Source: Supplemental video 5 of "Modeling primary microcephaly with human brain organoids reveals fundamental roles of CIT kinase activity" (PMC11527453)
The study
The authors grow dorsal forebrain organoids from human pluripotent stem cells with normal or altered CIT, which encodes a kinase found at the contractile ring and midbody, and compare tissue organisation and division of apical neural progenitors.

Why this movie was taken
It is a CIT +/+ control, most likely the H9 embryonic stem cell line isogenic to the CIT frameshift line (the label gives only genotype and day). A live organoid at day 35 of differentiation, in Matrigel in a thin compartment, is filmed by spinning-disk confocal. Lifeact-GFP (green) labels actin; H2B-mCherry (red) labels nuclei and chromosomes. Single two-colour panel showing a neural rosette: progenitors arranged around a central lumen, their apical side facing the lumen and basal side outward. The paper gives 5-10 min intervals over 8-16 h; the printed clock runs 00:00 to 15:50, apparently h:min. No scale bar.

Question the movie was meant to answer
Where in the rosette do progenitors divide, how does each division proceed and end, and how long does it take?

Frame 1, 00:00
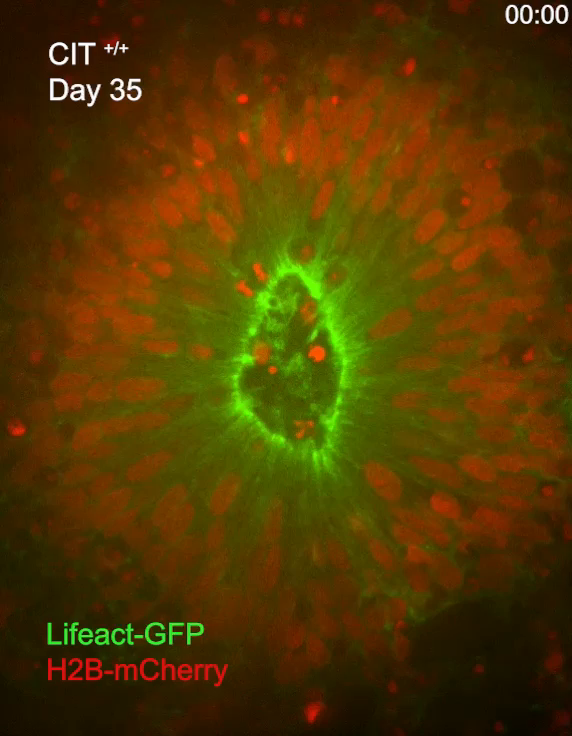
This rosette is a small neuroepithelium, the organoid's counterpart of the ventricular zone. Its progenitors span the wall radially and are joined near the lumen by adherens junctions, where an actomyosin belt is known to hold the apical surface together; here Lifeact-GFP is concentrated in a continuous ring around the lumen. In such epithelia nuclei migrate with the cell cycle, replicating DNA basally and moving to the apical surface for mitosis. A contractile ring then splits the cell and leaves a midbody, the structures where CIT kinase works. This control tests whether normal CIT supports apical, complete and timely divisions.

At the start the tissue is well polarised. Most nuclei are elongated, radially aligned and set back from the lumen, leaving an apical zone filled mainly by slender, actin-lined processes. One progenitor beside the lumen is already in late anaphase or telophase: its two compact H2B plates lie side by side along the surface, and its Lifeact-poor cytoplasm is pinched into two lobes, one around each plate, with a small Lifeact patch on the basal side of the notch. The cleavage plane therefore runs roughly perpendicular to the surface, giving both daughters apical contact. A single frame cannot show whether cytokinesis will finish. Two rounded cells near one end of the lumen have faint chromatin and an uncertain state. The condensed or fragmented H2B bodies inside the lumen are probably shed, dying cells.

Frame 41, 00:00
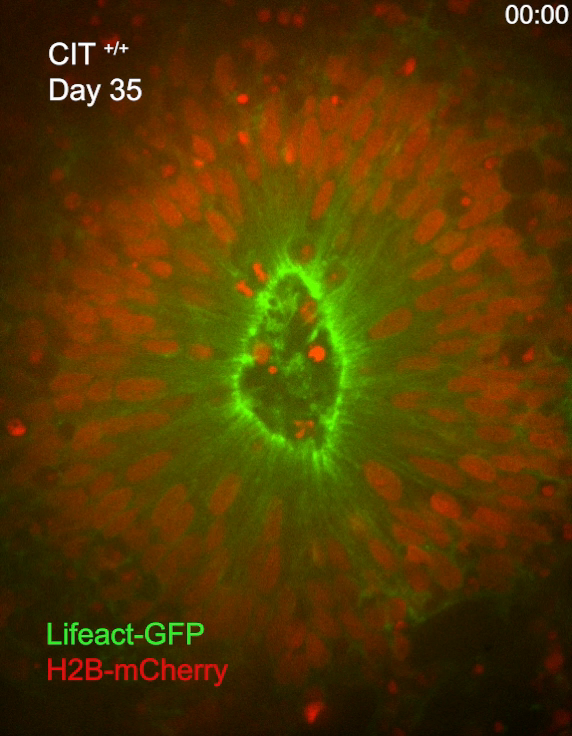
The rosette has not advanced in biological time: the clock still reads 00:00, and every nucleus, the apical actin ring and the bodies in the lumen keep their places, so this is the opening time point held on screen. The progenitor beside the lumen is therefore still caught in anaphase or telophase, with its two compact H2B plates separate and no further apart. This stillness should not be read as a stalled division or a slow cytokinesis, because no interval has passed over which to time it. The two rounded cells at the end of the lumen also remain unresolved. Whether the dividing cell's daughters decondense their chromatin and stay separate can only be judged once the clock moves.

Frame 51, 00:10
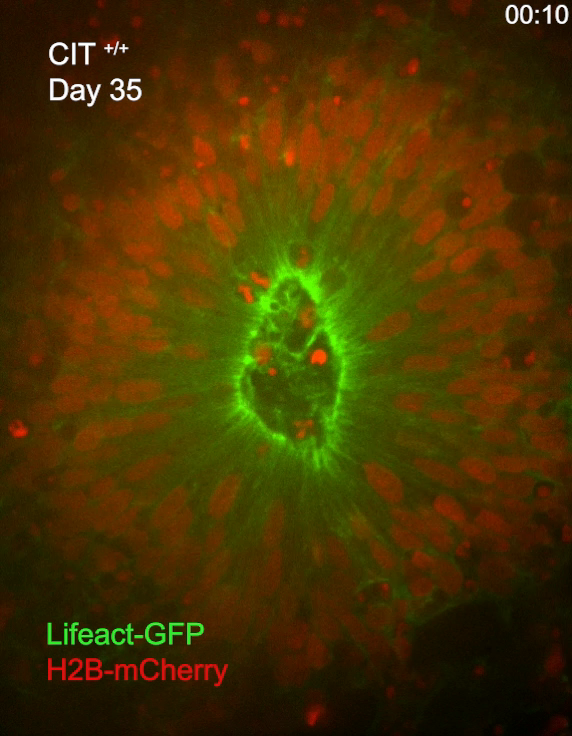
The dividing progenitor is now in telophase at the apical surface, and its furrow has probably cut most of the way through. Its two H2B masses remain separate and compact, but they have tilted relative to each other and lie slightly closer together. The Lifeact-poor cytoplasm, pinched into two lobes at the start, now forms two separate bodies, each around its own H2B mass, with a band of Lifeact between them. This fits chromosome segregation being over and the contractile ring closing. Chromatin has not visibly decondensed after ten minutes, which is not in itself a delay. A midbody cannot be resolved at this scale, so abscission is unproven.

One of the rounded cells at the tip of the lumen now has a clearer outline around irregular chromatin; it could be entering mitosis or dying. Inside the lumen, the Lifeact-positive material has rearranged into a curved strand, probably membrane or cell remnants moving in the fluid. The apical actin ring remains continuous, and interphase nuclei barely move, as expected for nuclear migration over so short a time.

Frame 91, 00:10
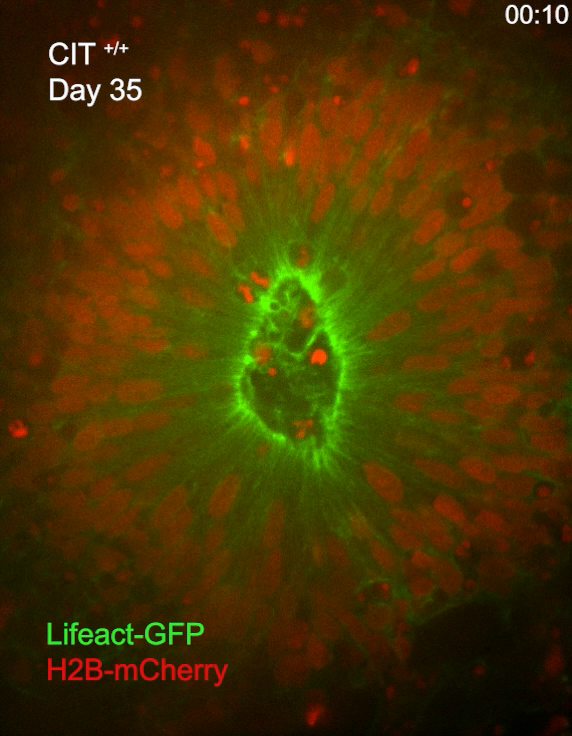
The rosette has not moved on biologically: the clock stays at 00:10, and nuclei, apical actin ring and luminal remnants all hold their places, so this is the same time point still on screen. The unchanged chromatin therefore says nothing about how fast this division is proceeding.

The held view does show more of the dividing progenitor's geometry. A small Lifeact-rich patch sits at its basal edge, in line with the gap between the two H2B masses, and the bright apical belt lies at the opposite end of that gap. Between them a weaker Lifeact band separates the two cell bodies. This is probably furrow cortex, brightest on the basal side where the notch was already present at the start; ingression from basal to apical, which would leave the midbody near the lumen, would fit. A neighbouring cell's membrane could add to the basal patch. The last bridge between the daughters is too small to see, so abscission remains unproven.

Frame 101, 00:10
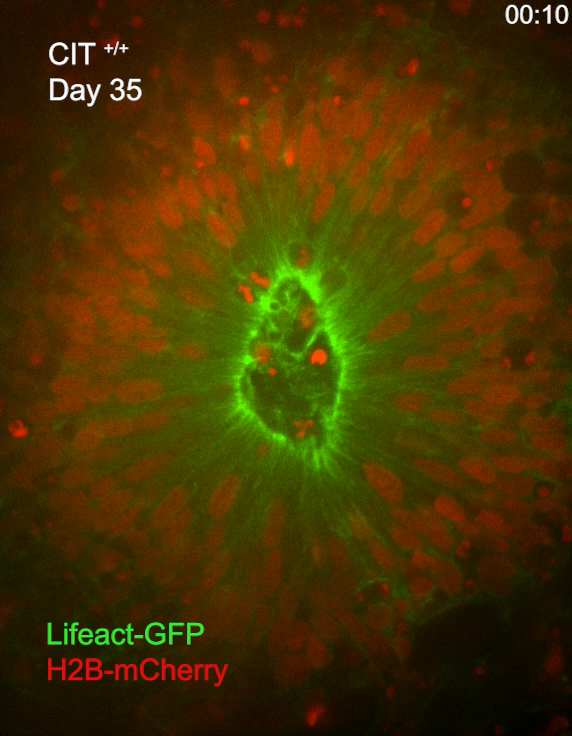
The rosette shows no biological change: the clock still reads 00:10, and the dividing progenitor's two compact H2B masses, the apical actin ring and the surrounding nuclei all hold their places. The progress of cytokinesis therefore cannot be judged further.

The outer wall of the rosette does add some context. Its nuclei are mostly smooth, oval and evenly filled with H2B, as expected of interphase progenitors, and I see no clear metaphase or anaphase plates among them in the sector away from the lumen. That fits mitosis being confined to the apical surface, though one optical plane at one time point is weak evidence. A few small, compact H2B bodies sit in rounded clear spaces there, one partly bordered by a curved Lifeact-positive rim. These are probably dying cells, perhaps being enclosed by neighbours, so a bright, condensed H2B spot in this tissue should not be counted as a mitosis by itself.

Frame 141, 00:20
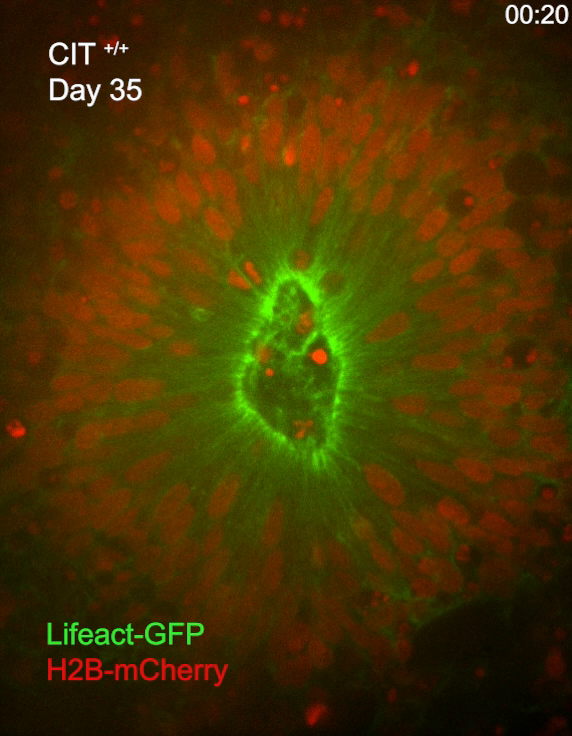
The two daughters are leaving mitosis, and a continuous actin-rich boundary now separates them. Their H2B masses have changed from compact, irregular bars to smoother, elongated bodies lying side by side along the radial axis; one is broader and fainter, as expected when chromatin decondenses and nuclei re-form. A thin, straight Lifeact line runs between them all the way to the apical belt. This is probably the paired cortex of the new sister membranes, and it supports the earlier reading of the basal Lifeact patch as part of the furrow. Ingression therefore appears complete at this resolution within about 20 minutes of the first telophase view, with a near-vertical division plane that should leave both daughters apical contact. Abscission, the final cut at the midbody, is not resolved and usually comes later.

The sister nuclei have already begun to move basally. In ten minutes they retreat by nearly half a nuclear length, about five times the outward shift of neighbouring nuclei, so tissue movement accounts for little of it. The rounded cell at the luminal tip has not formed a clear metaphase plate.

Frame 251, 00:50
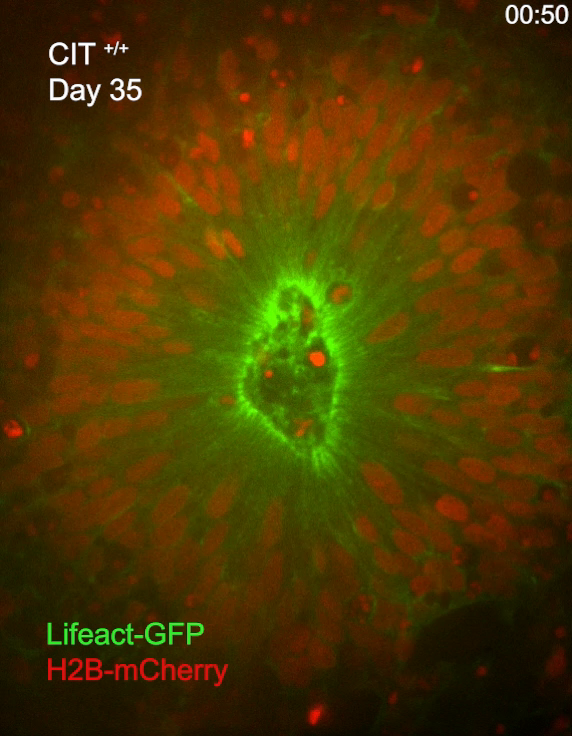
The two sister cells are entering interphase, and their nuclei keep moving basally at speed: in half an hour the pair has retreated by about another nuclear length, far more than the neighbouring tissue shifted. The nuclei stay side by side and become larger, smoother ovals as chromatin decondenses. A fine Lifeact line still runs from between them toward the apical belt, so the sisters probably keep their apical attachments as their nuclei leave. Neither refusion nor a binucleate cell is seen, but abscission remains unresolved.

Meanwhile, a rounded cell beside the luminal tip is probably in mitosis. A Lifeact-rich cortex outlines it from 00:30, and a condensed, crescent-shaped H2B mass appears inside at 00:40 and persists. Cortical actin typically stiffens mitotic cells as they round. The chromatin may have come into the focal plane rather than just condensed, and small actin-lined bulges on the cell's outer side keep death possible. The second rounded cell, at the very tip, may be leaving mitosis: its round body shrinks by 00:30, and at 00:50 a small nucleus lies basal to its former place, though no plates were seen.

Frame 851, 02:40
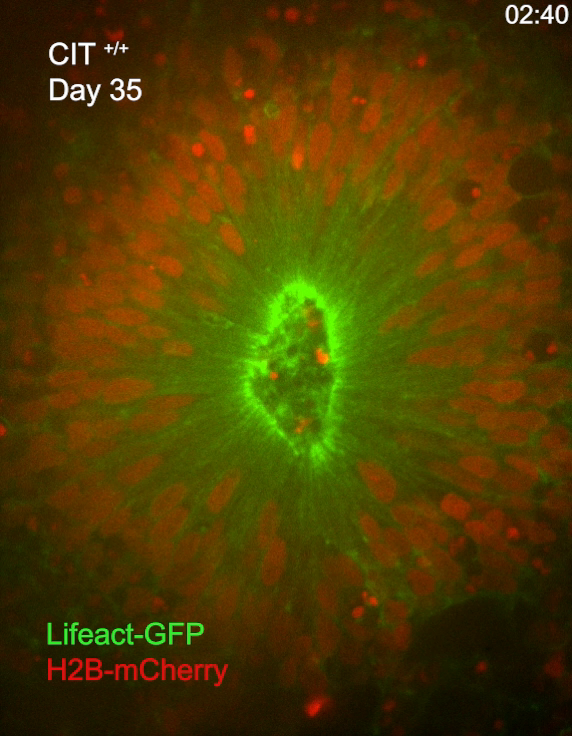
The sister nuclei are now separating within the nuclear layer, because they migrate basally at different rates. Both have decondensed into smooth interphase ovals. From about 01:10 one moves further outward and appears to join the more basal nuclei, though crowding makes its identity less certain. The other has stayed almost still since 01:00, so most of the fast retreat was over within the first hour. Uneven sister migration is known in other neuroepithelia, but here it does not reveal different fates. Two separate nuclei still argue against failed cytokinesis, without showing abscission.

The rounded cell at the luminal tip loses its condensed chromatin by 01:10. A faint oval nucleus then lies just basal to its place and shifts further basally by 01:40, which fits mitotic exit with the sister out of this plane. No plates or furrow are seen, so it cannot be counted as a completed division. No other clear division appears near the lumen. The largest luminal H2B body becomes smaller and irregular, which fits a dead cell breaking up, while the apical actin belt stays continuous.

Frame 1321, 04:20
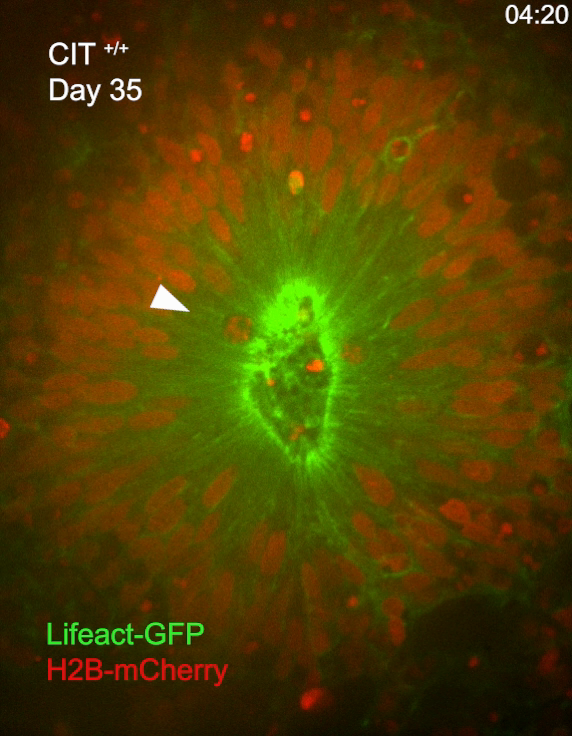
Two progenitors on opposite sides of the lumen now appear to be entering mitosis, close to the apical surface. The one the authors mark comes into view at 03:50 as a faint, elongated nucleus in the apical zone, where a wavy Lifeact outline had lain. By 04:00 it sits about a nuclear length closer to the lumen and looks irregular, and by 04:20 it is rounded with mottled H2B, as expected of condensing chromosomes in prophase or prometaphase. This fast final approach fits the apical nuclear migration typical of G2, though entry into the focal plane may contribute. The opposite cell also moves slightly toward the lumen and has similarly patchy chromatin. Neither shows a metaphase plate yet, so division timing starts roughly at 04:00.

In the nuclear layer, a compact, bright H2B body shifts apically until 03:20, then returns and gains overlapping Lifeact signal. It never forms plates and is probably a dying or engulfed cell. Nearby, an actin-rimmed cell repeatedly changes shape, perhaps engulfing debris or blebbing.

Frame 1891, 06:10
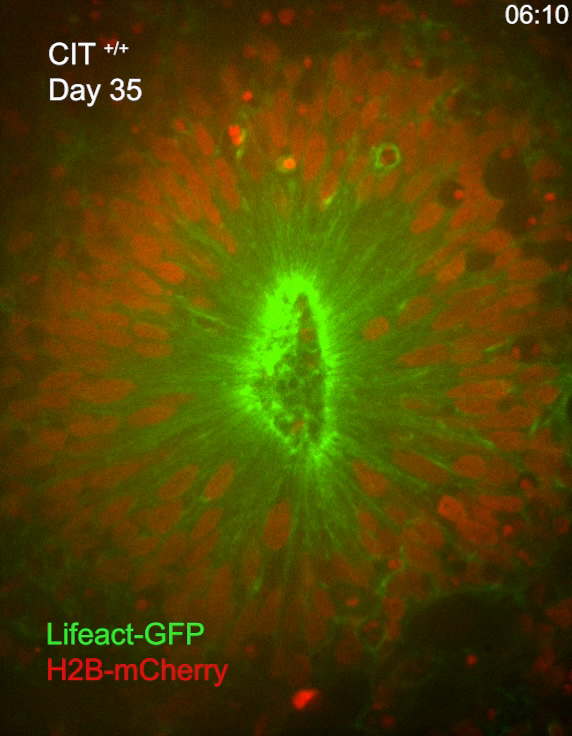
The marked progenitor completes chromosome segregation at the apical surface and partitions its cytoplasm within about ten minutes, confirming that it was entering mitosis at 04:20. By 04:40 its H2B has compacted into a broad, plate-like mass lying roughly radially in a cleared, round cell body, and it stays there through 05:00, probably metaphase. At 05:10 two parallel plates have parted along the lumen surface, and the single body has lengthened in the same direction. By 05:20 there are two bodies, one around each H2B mass, with a bright Lifeact band between them: the furrow has closed along a near-vertical plane. The nuclei then lengthen and move basally, fading from this plane by 06:10. First condensation to segregation took about 70 minutes; in other 5-week organoids progenitors divided 20 minutes to 2 hours after reaching the lumen [PMC5290330]. Abscission remains unresolved.

The opposite progenitor's H2B is a compact disc at 05:10, a ring at 05:20, a crescent by 05:30, then a smooth oval nucleus retreating basally. The ring is probably a chromosome plate seen end-on, so it likely divided with its sister out of plane; seeing one nucleus does not indicate failed cytokinesis.

The bright body in the nuclear layer sheds a smaller fragment, strengthening the case for death.

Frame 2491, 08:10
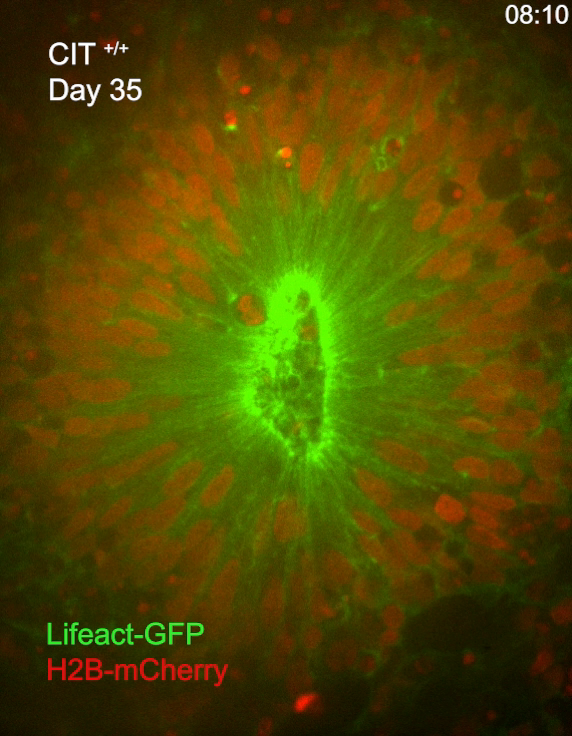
Another progenitor has entered mitosis against the apical belt near the luminal tip, the position where earlier divisions occurred. Its nucleus is absent from this plane at 06:50. At 07:00 a curved, already condensed H2B mass lies in the apical zone, and by 07:10 it has moved more than half a nuclear length closer to the belt, so the last part of its approach is seen. By 07:30 the cell body is rounded and cleared, and through 08:10 the chromatin gathers into a lobed mass without separated plates, probably prometaphase. Seventy minutes without segregation is not a clear delay, since the marked division took about as long. A Lifeact-rich strand tapers from the basal side of the rounded cell, and by 08:10 only a point remains. It may be the basal process thinning or being pulled in, as progenitors in other 5-week organoids do during mitosis [PMC5290330], or a neighbour's cortex.

The nucleus of the opposite progenitor retreats basally by about a nuclear length and elongates, as expected in G1.

In the nuclear layer, the compact H2B bodies gain Lifeact caps and one again has a small fragment beside it, which fits dying cells being engulfed.

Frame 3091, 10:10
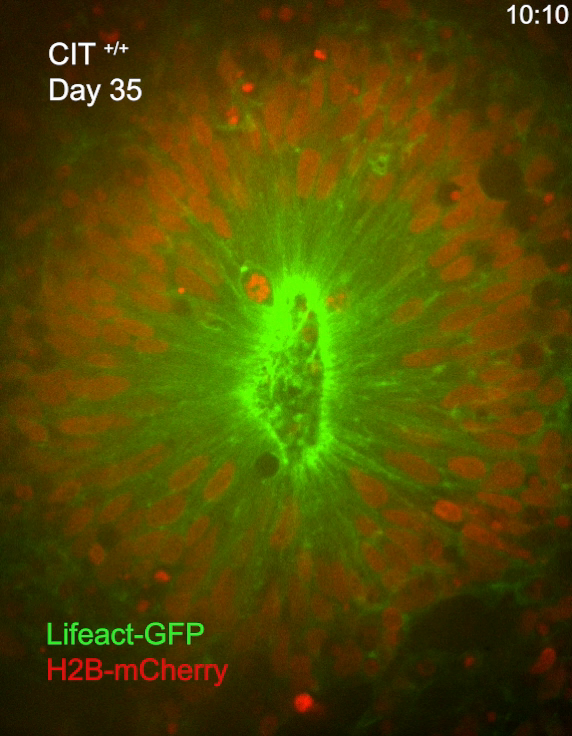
The progenitor beside the luminal tip has probably left mitosis, and another is entering it nearby. The first cell's lobed chromatin leaves this plane at 08:30, with a cleared cell body still against the apical belt. By 08:50 one faint nucleus lies there, and by 09:30 it has become an oval that has retreated basally, as expected in early G1. I see no plates or sister, so a division partly out of plane is inferred, and cytokinesis cannot be judged.

An elongated nucleus from the nuclear layer then probably makes the opposite journey. It covers about one nuclear length between 09:30 and 09:50, swells near the lumen, and by 10:10 has rounded, with bright, ring-like H2B clumps in a cleared body. This fits rapid G2 apical migration followed by prometaphase.

Across the tip, a faint, mottled H2B body appears from 09:30 and could be prophase or a dying cell. Farther along the lumen, a rounded, H2B-poor body persists from 09:10, possibly a mitotic cell whose chromosomes lie out of plane.

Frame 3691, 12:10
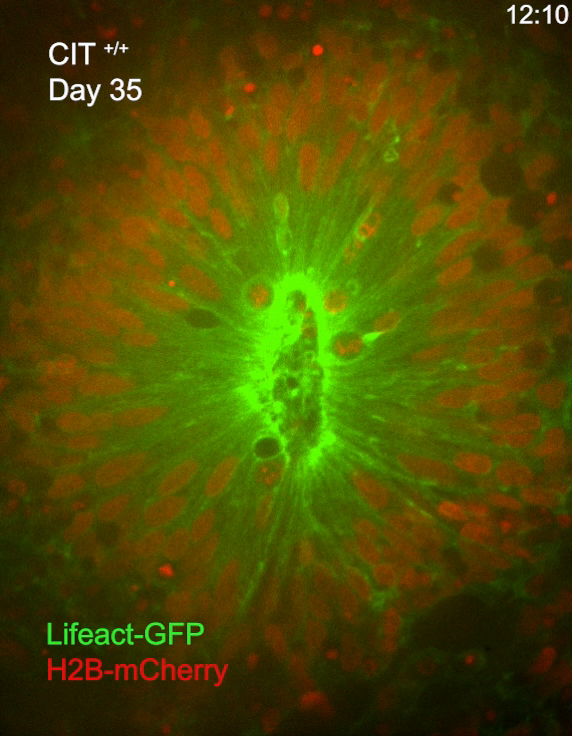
Several progenitors are now in mitosis around the lumen, and one has reached metaphase. On the side opposite the first tip cell, a nucleus with clumped H2B reaches the apical belt between 10:30 and 10:50 beside a bright Lifeact-rich process. This fits fast G2 migration; actomyosin drives it in zebrafish retina [PMC2791877], and may here. The cell rounds, its chromosomes stay scattered until about 11:40, and from 12:00 they form a radial bar, a plate seen edge-on. The bright basal process persists although progenitors in other 5-week organoids retract theirs in mitosis [PMC5290330], so it may belong to a neighbour.

The cell in prometaphase at 10:10 keeps a ring of condensed H2B until about 11:40. Its H2B then drops sharply to a smaller, dimmer mass, so it may have segregated along the optical axis or left the focal plane; delay cannot be judged.

At the other end of the lumen, another nucleus appears at 11:40 and moves about a nuclear length apically, and by 12:10 holds condensed clumps in a rounded body: a new mitosis.

The rounded, H2B-poor body beside it has persisted three hours and gained a Lifeact rim, so it is more likely a vacuole. By 12:10, fragmented H2B in an actin-lined radial process suggests cell death.

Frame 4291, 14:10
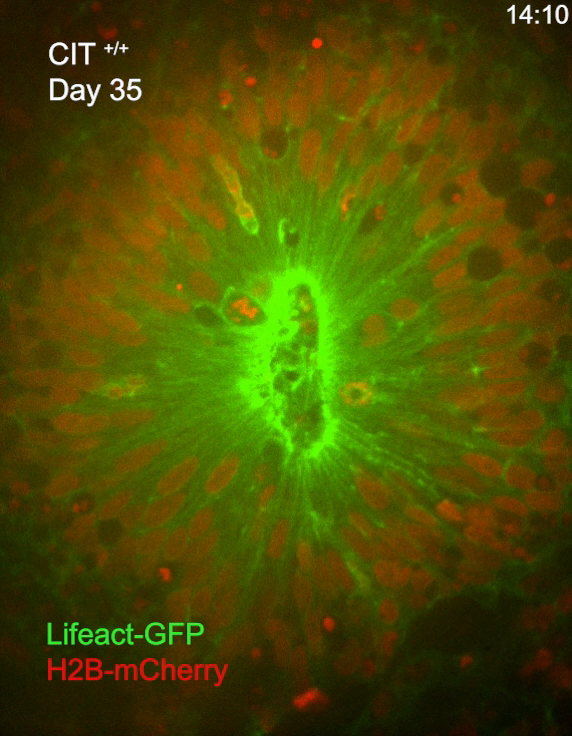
Two progenitors segregate their chromosomes at the apical surface while a third enters mitosis. The cell with the radial bar holds it until 12:40. By 13:00 two H2B masses lie side by side along the lumen, one fainter, and the brighter one occupies its own smaller, actin-rimmed body, so furrowing has begun or finished. It took about two hours after reaching the lumen, the upper end of the range in other 5-week organoids [PMC5290330]. Its daughter nuclei decondense and touch by 14:00 with no Lifeact line resolved between them, so full separation is uncertain.

The progenitor beside the vacuole divides more clearly. Two plates are just apart at 13:10 and well separated at 13:20, and by 13:30 a bright Lifeact boundary encloses each daughter. First condensed view to segregation took about 80 to 90 minutes. One nucleus then leads the other basally. At the tip, a compact H2B disc at 12:20 becomes a crescent, then an oval retreating nucleus, fitting exit with the sister out of plane.

Across the tip, a nucleus with clumped H2B moves apically between 12:50 and 13:10 and rounds. Its chromosomes form a ring, then loose clumps through 14:10, probably prometaphase.

Death probably continues: H2B fragments in radial processes change shape, and a new H2B clump becomes a hollow, Lifeact-overlapped ring by 14:10.

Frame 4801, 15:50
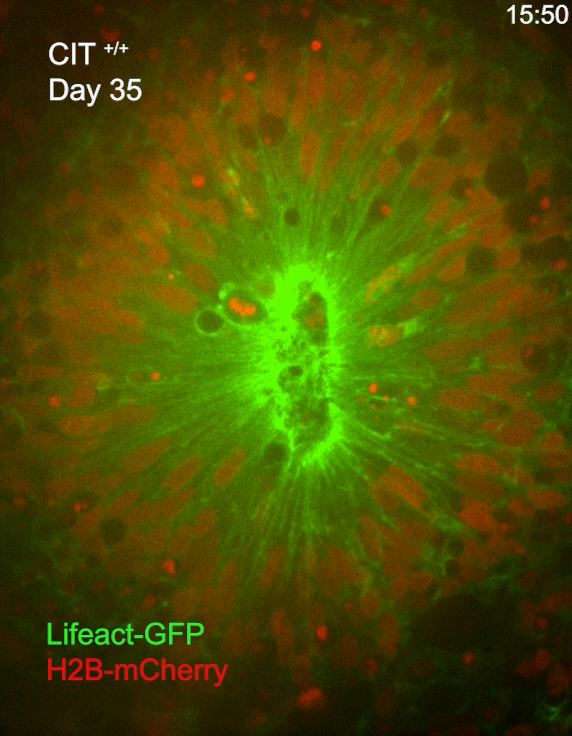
The tip progenitor reaches a metaphase-like state at the apical surface but does not divide before the movie ends. Its ring of H2B clumps has gathered into a thick bar in a cleared body by about 14:30; the bar narrows further by 15:10, and no plates separate by 15:50. That is about 80 minutes as a bar and nearly three hours after it rounded, longer than any resolved division here and beyond the two hours reported in other 5-week organoids [PMC5290330], so it is probably delayed, perhaps by an unsatisfied spindle checkpoint. Its outer Lifeact rim becomes lumpy late, which could be blebbing. The nuclei from the two divisions just completed fade or move farther basally, as expected in G1.

Farther along the lumen, the ambiguous hollow ring was almost certainly a dying cell, not prometaphase. It lengthens into beads by 14:50, then leaves a few compact H2B globules by 15:20, as in apoptosis. The actin-lined processes holding beaded H2B also break up.

Between 15:40 and 15:50, two nuclei with clumped H2B appear in the apical zone, one moving apically with Lifeact concentrated at its basal end. They may be in G2 migration, pushed by actomyosin behind, but a dying cell looked similar, so their fate is open. Strong illumination prolongs mitosis in cultured human cells [PMC10620154], so imaging stress may contribute to the delay and death.

